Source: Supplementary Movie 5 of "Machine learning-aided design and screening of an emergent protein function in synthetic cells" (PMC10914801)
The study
The authors use a machine learning model to generate variants of the bacterial protein MinE, which works with MinD to organise proteins in space and time inside the cell and help place the division site. They screen the variants computationally, in cell-like lipid droplets, and in living Escherichia coli.

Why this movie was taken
It belongs to the test in living cells. E. coli lacking their own minD and minE genes (strain HL1, ΔminDE) carry a plasmid encoding one generated variant, synMinEv5, together with MinD tagged with the fluorescent protein mGreenLantern. Expression is induced with IPTG. Green shows MinD; MinE is not labelled. Cells lie on an agarose pad at room temperature and are imaged by confocal microscopy, in a single field, one frame every 5 s. The printed clock (mm:ss) runs from 00:00 to 05:00. Scale bar 2 µm.

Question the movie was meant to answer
How is MinD distributed in these cells over time, and what sizes and shapes do the cells have when synMinEv5 is their only MinE?

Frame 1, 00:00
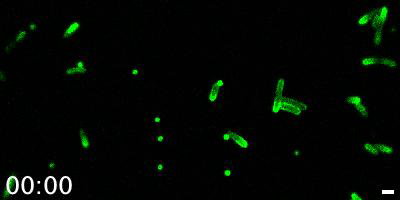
These E. coli carry a rebuilt Min system, which normally keeps division away from the cell poles. ATP-bound MinD dimerises and binds the inner membrane, and MinE then stimulates its ATPase and releases it to the cytosol, where it exchanges nucleotide and rebinds elsewhere. In wild-type cells this cycle sends MinD from pole to pole, typically within a minute or so. MinC rides on MinD and blocks FtsZ assembly, so its time-averaged minimum falls at midcell. Without Min, division also occurs at the poles, producing small minicells and long rods. The test is whether synMinEv5 can drive this cycle as the only MinE, and whether that is enough to place division.

At the start, mGreenLantern-MinD is unevenly distributed in many rods. Several are brighter toward one end, while two in the touching cluster show MinD along the cell outline, as expected for membrane binding. This asymmetry fits an oscillation caught mid-cycle, but a static polar cap would look the same in one frame.

The rods are roughly 2.3–7 µm long, alongside about a dozen round bodies less than 1 µm across, three of them touching a rod. These are most likely minicells, either left from divisions before induction or still forming because rescue fails. They make up about four in ten of the cells, no fewer than the 30% of cells under 2 µm reported for HL1 without any rescue (PMC2691406).

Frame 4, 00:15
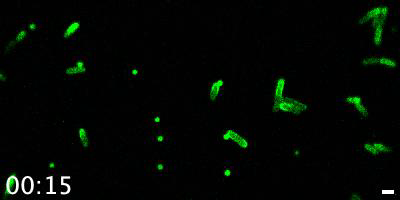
MinD is moving between cell halves, so synMinEv5 can evidently release it from the membrane, and static polar caps no longer explain the asymmetry in these rods. In the upright rod of the touching cluster, MinD empties from the lower pole while it builds along the membrane of the upper half. The long, nearly horizontal rod and the isolated rod at lower left also switch their brighter ends. The old cap persists at 5 s, both halves carry signal around 10 s, and the new side dominates by 15 s.

Synthesis or degradation would be too slow for such paired loss and gain; redistribution of existing MinD fits better. Probably synMinEv5 triggers ATP hydrolysis at the old cap, and freed MinD reloads with ATP and rebinds where MinE is scarce. A return swing is still needed to show oscillation.

The round bodies stay steadily bright, perhaps because they are too short for resolvable pole-to-pole patterns. The short, bright rod at upper left also shows no clear reversal.

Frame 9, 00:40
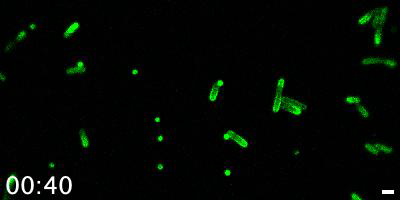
MinD is now swinging back to the halves it had left, the return needed to call this an oscillation, so synMinEv5 evidently sustains repeated release and rebinding as the only MinE. In the upright rod of the touching cluster, MinD stays in the upper half until about 25 s, reappears in the lower half at 30 s and lines its membrane by 40 s, while the old zone shrinks toward the upper pole. The long horizontal rod and isolated lower-left rod also reverse. The lower-left rod switches at roughly 10 s and 35 s, giving a period near 50 s, whereas the upright and horizontal rods return nearer 40 s, giving about 60–65 s, though one return sets these only loosely.

Shrinkage toward the pole suggests MinE strips MinD from the cap's inner edge, as the wild-type E-ring does, but MinE is unseen here. The lower of the two rods lying against the upright one switches earlier, around 20–25 s, and holds its new end, so each cell probably runs its own oscillator.

The upper of those two rods keeps MinD evenly along its outline, so expressing the pair of proteins does not make every rod oscillate; perhaps its MinE:MinD ratio is wrong for patterning. The round bodies and short bright rod also show no clear alternation.

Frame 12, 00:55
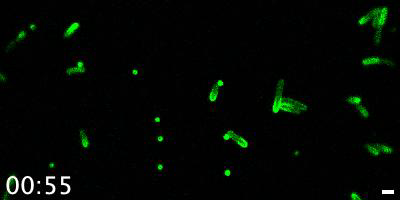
The rods complete this swing out of step with one another, which supports a separate Min oscillator in each cell. In the upright rod, the upper polar cap disperses by 45–50 s, and MinD collects in the lower half, then draws in toward the lower pole by 55 s while the rest of the rod stays dim. This repeats at the opposite pole the shrinkage seen earlier, as expected if synMinEv5 strips each MinD zone from its inner edge. The long horizontal rod finishes its reversal by about 50 s.

The lower rod lying against the upright one holds its far-end cap to 45 s, then loses it as MinD spreads back toward the contact by 55 s. That is about 25–30 s after its previous switch, so its full cycle is probably 50–60 s. In the upper-right cluster, the downward arm loses MinD from its lower end as the upper end fills, probably within one cell about 7 µm long.

Two short rods, each about 2.5 µm long, also switch ends near 45 s. The shorter member of the right-hand bent pair passes MinD to the contact after holding it at its outer end since about 20 s, so shortness alone does not prevent alternation. One rod of the pair below it moves its MinD toward their contact. The short bright rod at upper left keeps its MinD in place, and the round bodies stay steady.

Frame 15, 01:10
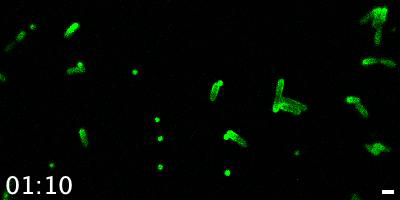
The rods begin another half-cycle, so synMinEv5 is still driving MinD release and rebinding. The isolated lower-left rod switches ends between 01:00 and 01:05, about 53 s after its first such switch. The upright rod lags: its lower cap holds at 01:00, MinD starts lining the upper pole by 01:05, and both ends carry MinD at 01:10, about 65 s after the same step. The long horizontal rod is only starting its handover, so it is slower still. No single period fits all the cells.

The two central rods with round bodies at one end also reverse. In the lower one, MinD lines much of the outline at 01:00 and favours the opposite half by 01:05; the whole handover takes about 15 s of a half-cycle a little over 20 s. MinD therefore spends little of its cycle parked at a full cap in this cell, and new binding probably begins while the old zone is still being released.

The attached round bodies stay bright while MinD swings within these rods. That favours minicells already closed off by a septum, although neighbouring cells merely touching would look alike. Their steady signal could mean uniform membrane coverage, or movement too small to resolve.

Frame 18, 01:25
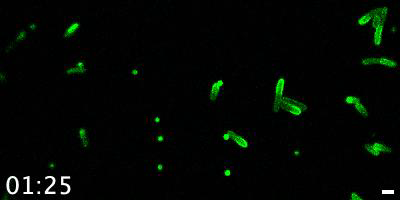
The rods complete the handover they had begun, so synMinEv5 is now driving a second full cycle. In the upright rod, the lower cap shrinks to a remnant at the pole by 01:15 and is gone by 01:20, while MinD lines the upper half. The same switch occurred between 00:05 and 00:10, so the full period is about 65 s. The long horizontal rod lags by several seconds, its far end dominating only by 01:25.

The lower central rod clears MinD from the end beside its round body and gathers it along the opposite half, yet the round body stays bright. This again suggests separate cytoplasms: a connected compartment should probably lose MinD with its pole.

In the upper-right cluster, the shared top dims as two diverging arms brighten at their far ends. The downward arm swings within its own length, so the left arm is probably a second cell that touches it at the top and happens to switch at the same time.

In the right-hand bent pair, the shorter member again holds a compact cap at its outer end, having moved MinD back from the contact near 01:05. Even this rod of about 2.5 µm therefore oscillates. The short bright rod still shows no clear reversal.

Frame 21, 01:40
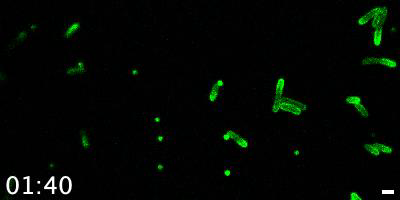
The rods start the return half of their second cycle, so synMinEv5 keeps reloading the oscillator without visible damping. In the upright rod, MinD fills the upper half until 01:30, then retreats toward that pole as it reappears at the lower pole by 01:40. The same reappearance came near 00:30–00:35, so its period is about 65–70 s. The isolated lower-left rod and the upper central rod with a round body also reverse, and that round body stays bright.

The lower rod touching the upright one holds its far cap to 01:35, then MinD spreads along its whole outline by 01:40. It did this around 00:50, so it cycles faster, near 50 s. Neighbours with different periods again imply independent oscillators, perhaps reflecting cell length or the MinE:MinD ratio, which varies with plasmid expression.

In the right-hand bent pair, MinD in the shorter member spreads from its outer end toward the contact, as it did near 00:45. That repeat, about 55 s apart, shows that this short rod is oscillating too.

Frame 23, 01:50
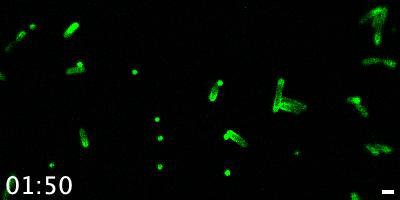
The rods complete most of this return swing, so synMinEv5 keeps the oscillation running through its second cycle. In the upright rod, the upper MinD zone shrinks to a small polar remnant while MinD fills the lower half. In the lower rod touching it, the far cap has gone and MinD gathers toward the contact. The lower central rod has MinD around its whole outline at 01:45, then favours the end beside its round body by 01:50, a handover of about 15 s in all. The long horizontal rod is mid-handover, with MinD at both ends.

In the right-hand bent pair, the shorter member finishes another swing: its outer end dims as MinD concentrates at the contact, completing its second cycle.

Cells at the left brighten while several at the right dim, including an isolated round body; focus drift is likelier than changing MinD levels, so only redistribution within each cell is informative.

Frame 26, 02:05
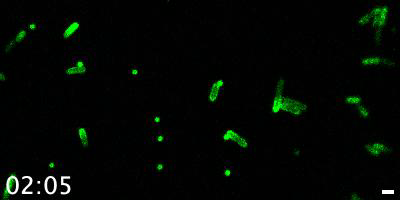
The rods finish one handover and several start the next, so synMinEv5 is sustaining oscillation past two minutes. In the upright rod, the upper remnant fades and MinD draws in toward the lower pole, as it did near 00:55, again giving a period of about 70 s. The isolated lower-left rod reverses again by 02:00. The long horizontal rod keeps a small far-end remnant at 01:55, then loses it. The downward arm of the upper-right cluster empties its lower end mostly within one frame, by 02:00, so the last MinD may leave abruptly, perhaps as local MinE:MinD rises.

The lower rod touching the upright one spreads MinD outward again by 02:05, about 25 s after its previous handover, supporting its faster cycle. Both central rods with round bodies also begin handovers.

In the right-hand bent pair, the shorter member holds MinD at the contact until 01:55, then relaxes to nearly even coverage: the return has begun, but the outer end does not yet dominate.

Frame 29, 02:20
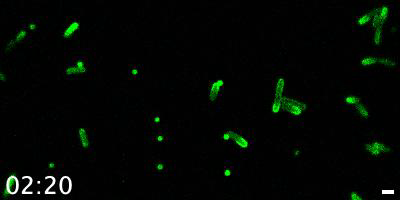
The rods begin or complete another half-cycle, so synMinEv5 still drives the oscillator with no clear loss of strength. In the upright rod, the lower cap persists while MinD returns to the upper half from about 02:10, and both ends are lined by 02:20. It was in the same state at 01:10, giving a period of about 70 s. With MinD on both ends, midcell is dimmer, consistent with the minimum that would favour division there if MinC follows MinD.

The lower central rod switches fastest: MinD favours the end away from its round body by 02:10, then forms a compact zone there. The adjoining pole becomes dim while the round body stays bright, again favouring separate cytoplasms. In the upper central rod, MinD moves the other way, toward its round body.

The downward arm of the upper-right cluster refills its lower end. In the right-hand bent pair, the shorter member's outer end dominates again, about a minute after it last did so.

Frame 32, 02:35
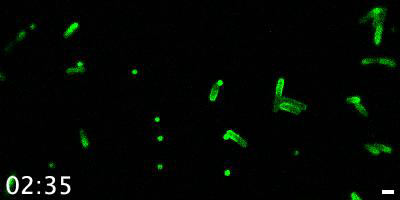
The rods go through another round of handovers, and repeat timings now show that synMinEv5 gives each cell a fairly stable period. The upright rod clears its lower cap by 02:30 and lines its upper half; the same clearance ended near 01:20, so its cycle is nearer 70 s. The lower rod touching it keeps its far cap to 02:25, spreads MinD around its outline, then favours the contact by 02:35, giving about 50 s. The lower central rod shifts MinD to the end beside its round body about 45 s after doing so before. Differences in MinE:MinD ratio or cell length could explain this spread.

In the right-hand bent pair, the shorter member passes MinD back to the contact, confirming repeated oscillation.

In the upper-right cluster, the left arm's outer end empties while the downward arm's lower end stays filled. Both arms had filled together near 01:25, so they have drifted apart in phase, strengthening the case for separate cells.

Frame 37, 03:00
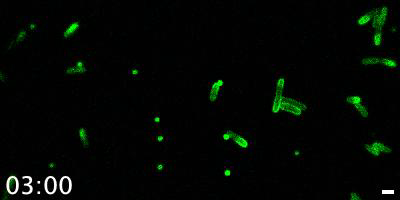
The rods carry out another set of handovers, so synMinEv5 is still cycling MinD at three minutes, each cell on its own timing. In the upright rod, MinD reappears at the lower pole by 02:50 and dominates there by 03:00, about 70 s after the same return near 01:40. The lower rod touching it spreads MinD from the contact toward its far end again, keeping its roughly 50 s cycle.

The lower central rod shows the sequence clearly: MinD stays beside the round body until 02:45, covers the whole outline at 02:50, favours the far half by 02:55, then compacts there. The adjoining pole is nearly empty while the round body stays bright, as before. The upper central rod moves MinD toward its own round body only by 03:00.

In the upper-right cluster, the left arm refills its outer end while the downward arm's lower zone shrinks toward its pole, consistent with stripping from the inner edge. No cell visibly divides, so the round bodies' origin remains unresolved.

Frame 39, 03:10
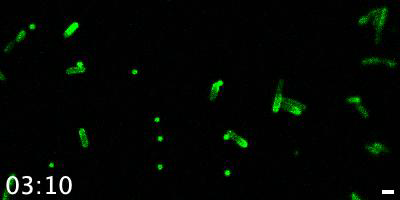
The rods finish some handovers and begin others, so synMinEv5 is still turning MinD over past three minutes. In the upright rod, the upper cap disperses and MinD concentrates in the lower half by 03:10, about 70 s after the same step near 02:00. The lower rod touching it gathers MinD at its far end from 03:05, keeping its faster rhythm.

The lower central rod holds its far zone at 03:05, then MinD reappears at the pole beside the round body by 03:10 while the far zone persists. New membrane binding therefore starts before the old cap is gone, probably fed by MinD that MinE has just released. The upper central rod instead clears its free end as MinD collects toward its round body, and the isolated lower-left rod becomes lined at both ends.

The downward arm of the upper-right cluster loses its lower zone, about 65–70 s after its previous emptying. Right-hand cells dim generally, probably from focus drift, but this end dims more than the shared top.

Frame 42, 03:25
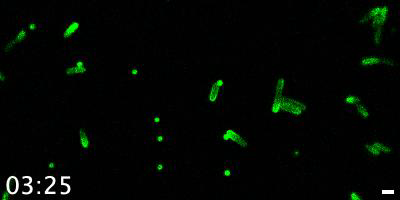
The rods go through another set of handovers, so synMinEv5 is still keeping each cell's MinD on a repeatable schedule. The lower central rod spreads MinD over its whole outline by 03:15, then concentrates it beside its round body by 03:20. It made that switch near 01:50 and 02:35, so its period holds at about 45 s over these cycles. The upper central rod does the opposite: MinD spreads from its round-body end around the outline, lining the free pole and nearby sides by 03:25. Both round bodies stay bright.

The upright rod is slower. Its lower zone shrinks toward the pole while MinD gradually lines the upper half, about 65–70 s after the same return. This overlap suggests that synMinEv5 strips the old cap's inner edge while released MinD rebinds at the far end. The lower rod touching it relaxes from far-end enrichment to nearly even coverage.

In the upper-right cluster, the left arm's outer end empties as the downward arm refills, keeping them out of phase.

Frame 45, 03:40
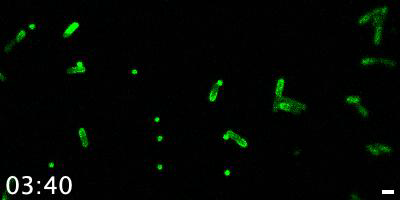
The rods keep their individual schedules, so synMinEv5 still holds a near-constant cycle time in each. In the upright rod, the lower cap persists at 03:30, shrinks at 03:35 and is essentially gone by 03:40, leaving MinD on the upper half. The same clearance ended near 01:20 and 02:30, fixing its period at about 70 s. The cap's loss is quick compared with its long hold, probably because synMinEv5 outnumbers the remaining MinD as the cap contracts.

The lower central rod moves MinD from beside its round body to the far end by 03:40, matching 02:10 and 02:55, so its 45 s period also holds. The lower rod touching the upright one compacts its MinD at the contact. In the upper central rod, MinD retreats from the round-body end toward the free pole, while the round body stays bright.

In the upper-right cluster, the left arm refills while the downward arm remains filled, so their phases overlap again, as independent oscillators with different periods would allow.

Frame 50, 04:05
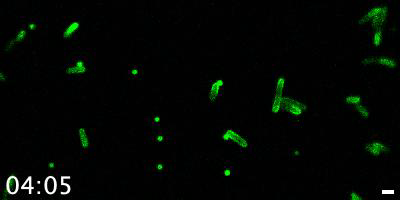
The rods run another round of handovers past four minutes, so synMinEv5 is still driving the oscillator on each cell's own schedule. In the upright rod, the upper zone shrinks toward its pole before MinD reappears at the lower pole around 03:55 and lines both ends by 04:05, 65–70 s after the same return. The lower rod touching it spreads MinD over its outline at 03:50 and favours its far end by 03:55, keeping its 50 s cycle.

The lower central rod holds its far cap to 03:55, and MinD returns beside the round body from 04:00. That is about 50 s after its last return, so its period is better put at 45–50 s. The upper central rod meanwhile moves MinD toward its own round body.

In the long horizontal rod at upper right, MinD occupies both ends with a dim midcell at 03:50 before one end takes over. This transition probably helps keep average MinD low at midcell, where division should be permitted if MinC follows MinD.

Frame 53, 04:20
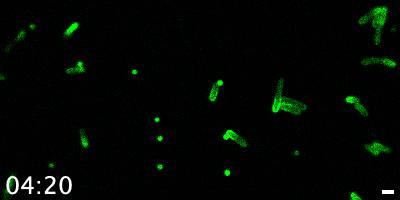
The rods go through another set of handovers, so synMinEv5 is still recycling MinD past four minutes. The upright rod empties its upper pole from 04:10, and MinD gathers in the lower half by 04:20, about 65–70 s after the same step. In the lower rod touching it, the far cap lasts to 04:15, then gives way to nearly even coverage by 04:20. That is about 55 s after the last such relaxation, so its period is better put at 50–55 s.

The two central rods run in opposite directions. The lower one concentrates MinD beside its round body by 04:10, whereas the upper one lines its outline and then collects MinD in its free half. This leaves a dark gap before a still-bright round body, good evidence for separate cytoplasms there.

In the upper-right cluster, the downward arm's lower zone fades by 04:20, about 70 s after its last emptying, as the left arm refills. In the bent pair, the shorter member draws MinD into a compact outer cap.

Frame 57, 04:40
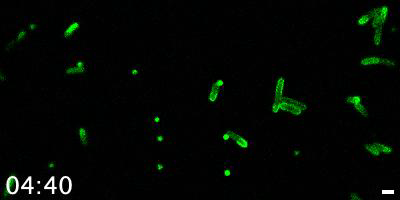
The rods complete another round of handovers, so synMinEv5 still cycles MinD at nearly five minutes. In the upright rod, the lower cap begins shrinking by 04:30 while MinD lines the upper pole; by 04:40 the upper half dominates and only a polar remnant is left below, keeping the 65–70 s cycle. The lower central rod is faster: MinD occupies both ends at 04:25, favours the far half by 04:30 and draws into a compact cap by 04:40, about 50 s after its last such switch.

The long horizontal rod passes through nearly even coverage at 04:30 before MinD gathers at its opposite end, and the isolated lower-left rod also reverses. In the bent pair, the shorter member's outer cap gives way to a compact zone at the contact. The downward arm of the upper-right cluster begins to refill.

The round bodies show no end-to-end alternation. In other work, some short E. coli cells show MinD oscillating in time but not between ends (PMC11613459), so small size probably suffices to explain this even if synMinEv5 is active inside them. The bent-pair rod, near 2.5 µm, still alternates, so any size limit here lies below that.

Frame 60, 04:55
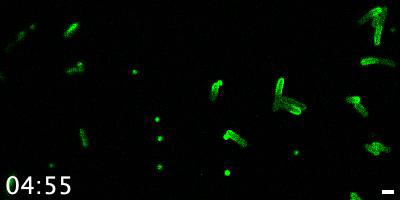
The rods carry out another set of handovers, so synMinEv5 is still cycling MinD just before the movie ends. In the upright rod, the remnant at the lower pole is released by 04:45, 65–70 s after the same clearance. The lower rod touching it gathers MinD at its far end, about 50 s after doing so before.

Both central rods now move MinD toward their round bodies, having run oppositely at 04:20. The upper one lines its outline at 04:45 and empties its free end by 04:55. The lower one holds a compact far cap at 04:45, covers its outline at 04:50 and favours the round-body end by 04:55. This alignment is expected when independent oscillators with slightly different periods drift past each other.

The left arm of the upper-right cluster empties its outer end while the downward arm fills its lower half.

Regular oscillation in these rods does not by itself show that division is placed correctly: round bodies remain about as numerous as in HL1 cells without rescue (PMC2691406), and no division is seen. The oscillation and its job at midcell may therefore come apart in this variant.

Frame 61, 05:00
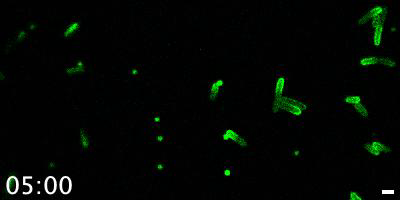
The rods are still mid-cycle when the movie ends, so synMinEv5 has kept MinD oscillating for the full five minutes without visible damping. In this last step the isolated lower-left rod finishes a handover: its upper end loses MinD while the lower end keeps it, a contrast that the cell's overall dimming, probably focus drift, would not create. The shorter member of the bent pair relaxes from enrichment at the contact to nearly even coverage, as in its earlier swings. The lower central rod draws MinD further toward its round body, and the upright rod holds its upper zone, as expected for a slower cell.

Periods of roughly 45–75 s, differing between neighbours, show that this variant can replace MinE in driving oscillation. Division placement looks unrescued. In other work, MinD without MinE turns HL1 cells into long filaments (PMC2691406); none are seen here, so synMinEv5 probably lifts the MinCD block enough to let cells divide. The many minicells suggest that the block at the poles is then too weak. MinC, FtsZ and divisions are unseen, and some minicells may predate induction.

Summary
MinD-ATP binds the inner membrane, and MinE triggers ATP hydrolysis and releases it. MinD then reloads and rebinds where MinE is scarce. Other work established this cycle; here, synMinEv5 appears to drive it as the only MinE. At 00:00 many rods hold MinD mainly at one end. By 00:15 several have moved it to the other half, and by 00:40 back again, establishing oscillation. This paired loss and gain within each cell fits redistribution, not synthesis or degradation.

The swings continue to 05:00 without clear damping. The upright rod takes about 69 s per cycle, clearing its lower cap near 01:20, 02:30, 03:40 and 04:45. The lower rod touching it takes about 52 s, the lower central rod about 46 s and the long horizontal rod about 76 s. Even the bent-pair rod near 2.5 µm alternates, roughly every 55–60 s. MinD often lines both halves during handover, then the old zone shrinks toward its pole. No cell visibly divides. Slow brightness drift, opposite at the two sides of the field, probably reflects focus.

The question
MinD alternates between the ends of most clearly resolved rods (00:00, 00:15 and 00:40 in the upright rod; 02:35 and 02:55 in the lower central rod). Not all do: the upper rod of the touching cluster keeps even coverage for five minutes, and one short lower-right rod switches once, near 00:45, and does not return. Round bodies and the short bright rod show no resolved alternation, though near-saturated signal could hide a weak one in the latter.

Rods are about 2.3–7 µm long, and no long filaments appear. About a dozen round bodies, under 1 µm across, lie alone or against rods (00:00 and 05:00), against about 17 rods. In companion movies, round spots were 4 of 143 objects with wild-type MinE and 2 of 87 with synMinEv25, against 9 of 21 here, though those movies were taken at lower magnification. HL1 without rescue has about 30% of cells under 2 µm (PMC2691406). The cells therefore keep a minicell phenotype, which is also how the authors describe them: synMinEv5 makes Min oscillate but does not restore proper division. Oscillation is not sufficient for division placement. Some minicells may predate induction, since none is seen forming.

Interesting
1. Why does oscillation not place division? Averaged over the movie, MinD at midcell is about 60–65% of the brighter end in the three rods of about 6–7 µm, but over 80% in two rods of about 3–4 µm, and the bent-pair rod near 2.5 µm has no dip. A shallow minimum may leave poles and midcell too alike, or MinCD may be too weak at the poles; both are guesses. Compare the averaged profile in length-matched cells with wild-type MinE, and image FtsZ and MinC.

2. Touching rods oscillate with different periods. Three rods of about 6–7 µm take 69–76 s and seven shorter ones 46–58 s, but the longer member of the bent pair, under 3 µm, takes roughly 80–100 s, so length is not the whole cause. In other work period hardly changes with length (PMC11613459), and in a model small changes in MinE or MinD alter it strongly (PMC1484588). MinE:MinD ratio, varying with plasmid expression, is a good candidate. Tag synMinEv5 and relate period to length and both protein levels.

3. Attached round bodies stay bright while the adjoining pole empties (02:20, 04:20). They are probably closed-off minicells, but neighbours in contact would look alike. Photobleach the rod to see whether the round body loses signal, and stain membrane and DNA. Time-lapse from before induction would show whether new ones form.

4. The polar zone shrinks inward-edge first, and its last MinD can vanish within one or two frames (03:30–03:40). The sequence is fairly clear; the cause is a guess. synMinEv5 may concentrate at the zone's edge, like the wild-type E-ring (PMC7276532), until it overwhelms the remaining MinD. Image tagged synMinEv5 with MinD at faster frame rates, beside wild-type MinE.

